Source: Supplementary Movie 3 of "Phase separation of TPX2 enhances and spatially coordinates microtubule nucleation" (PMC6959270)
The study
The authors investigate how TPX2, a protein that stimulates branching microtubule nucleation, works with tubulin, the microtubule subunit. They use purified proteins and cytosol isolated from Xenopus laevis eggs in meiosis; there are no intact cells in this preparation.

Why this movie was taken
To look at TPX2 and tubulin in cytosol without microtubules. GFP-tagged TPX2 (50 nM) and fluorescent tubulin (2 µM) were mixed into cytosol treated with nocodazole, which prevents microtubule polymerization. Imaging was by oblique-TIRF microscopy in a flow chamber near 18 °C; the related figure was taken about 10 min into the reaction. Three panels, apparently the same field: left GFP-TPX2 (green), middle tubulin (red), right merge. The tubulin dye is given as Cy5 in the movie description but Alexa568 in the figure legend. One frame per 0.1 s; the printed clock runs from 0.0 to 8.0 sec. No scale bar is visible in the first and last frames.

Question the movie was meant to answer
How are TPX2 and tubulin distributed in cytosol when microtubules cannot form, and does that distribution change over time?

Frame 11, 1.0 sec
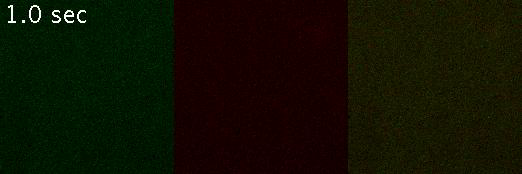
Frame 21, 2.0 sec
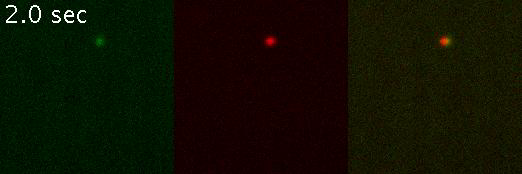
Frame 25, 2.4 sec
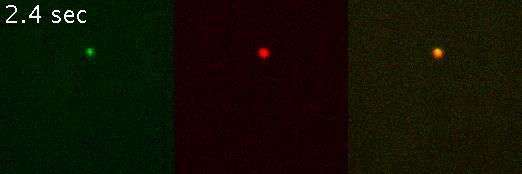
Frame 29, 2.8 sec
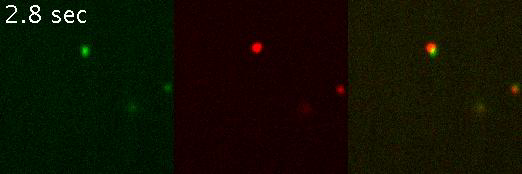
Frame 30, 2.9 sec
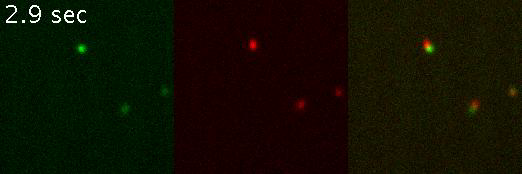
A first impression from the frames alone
TPX2 and tubulin share discrete bodies in cytosol with no microtubules, and no sharp body carries only one of the two. Frames show: every body that becomes sharp carries both proteins at some point, the two signals travel together, and no filament is visible. The tubulin-only views are blurred or momentary. Established: nocodazole binds tubulin dimers and blocks polymerization, and purified TPX2 and tubulin form co-condensates at a similar TPX2 concentration. Inference: tubulin can join TPX2 bodies in crowded cytosol, despite competing partners, without a lattice. The absence of single-protein bodies suggests that each body depends on both proteins or that one recruits the other. The sample is a handful of bodies in one field.

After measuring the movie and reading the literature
TPX2 and tubulin share drifting particles without microtubules
In frog egg fluid where microtubules cannot form, all six tracked particles in this movie carried both TPX2 and tubulin at some time, which is what the authors filmed it to show and already report.

In egg cytosol treated with nocodazole, TPX2 and tubulin appear together in a few compact bodies that drift through the field. All six tracks, about four to six physical bodies, carry both proteins at some time. Bright detections always pair: 62 of 62 for tubulin and 74 of 74 for TPX2, with none matching after one channel is rotated. These are repeated views of a few bodies.

The evidence is not all on one side. Of 118 tubulin detections, 27 have no TPX2 partner, and 14 of these have none in an adjacent frame either. They are dimmer and broader, but widths differ little at matched brightness. Frames 51 and 69 show tubulin nearly in focus with almost no TPX2. On average, weak TPX2 signal is present at the tubulin-only spots, and apart from one faint spot at the field edge all belong to tracks that show both. So the observation holds for bodies over time, not for every frame.

The displacement between the colours follows the next step with slope 0.46 (interval 0.41-0.51), so tubulin was imaged about half a frame after TPX2. This excludes leakage within one exposure. Leakage between successive exposures is unlikely: in Movie 4 bright TPX2 gives no measurable tubulin-channel signal before tubulin arrives. That test applies to Cy5, and the dye here is named inconsistently.

The interpretation is partly supported. Shared bodies without a visible filament are seen. Whether each body depends on both proteins is untested, because no condition lacks either one. The paper's buffer data make it plausible: BSA is excluded, and tubulin lowers the TPX2 condensation threshold from about 187 to 37 nM, with 50 nM added here. Nonspecific aggregation in cytosol and microtubule remnants below resolution are not excluded. Liquid behaviour and recruitment order are not shown by this movie.

None of the three other movies opened repeats the condition.

This is the paper's own result. Its text describes small, spherical, mobile co-condensates in nocodazole cytosol and cites this movie, Fig. 2c shows one from five replicates, and the movie description explains the colour offset. The nearest later paper opened, on a TPX2 fragment, restates it. Only a small count is added, so interest is low.

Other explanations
Mutually exclusive with the 80% above.
1) Nonspecific aggregates trapping both proteins, 9%. Against: BSA excluded in buffer. For: no inert-protein control in nocodazole cytosol.
2) Short microtubule remnants coated with TPX2, 5%. Against: 0.3 mM nocodazole, mixed on ice, compact shape. For: remnants below resolution would look the same, and TPX2 protects microtubules from taxol-washout depolymerization (Supplementary Fig. 4a).
3) Channel bleed-through, 4%. Against: the half-frame lag excludes leakage within one exposure; in Movie 4 GFP on the lattice was 89.6 above background while tubulin-channel signal was 1.0 (background SD 10.5); red/green ratio varies 0.3-6.3. For: red and green scores correlate (rho 0.78), as bleed-through would also give; the lag does not exclude GFP excitation during the second exposure; the Movie 4 test is for Cy5 and contrast-scaled display, whereas Fig. 2c says Alexa568.
4) Some bodies truly tubulin-only, 2%. For: 27 red-only detections, frame 69 nearly sharp. Against: all 6 tracks carry green at some time, and mean green at red-only spots is above empty frames.

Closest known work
PMC6959270 (source, opened): same movie, result and interpretation. Left as new: only a per-body count. PMC10284871 (opened, passages): a TPX2 C-terminal fragment co-condenses with soluble tubulin in buffer and on microtubules, and it restates the full-length result; differs in fragment and in lacking nocodazole cytosol in the passages read. PMC8390506 (opened, passages): importins inhibit TPX2 condensation; different question. PMC9239687 and PMC8660824 (abstracts in search results only): CAMSAP2 co-condensates and NuMA droplets that concentrate tubulins; other proteins.

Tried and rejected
Threshold 2-3 filled frames with compression noise; replaced by 9. Rejected: chance pairing, fixed channel misalignment, red position following the previous step. Not upheld: the idea that all red-only views are simply blurred (matched-brightness widths differ little), and that all are momentary (14 of 27 have no green in an adjacent frame). Literature searches found no closer open paper.

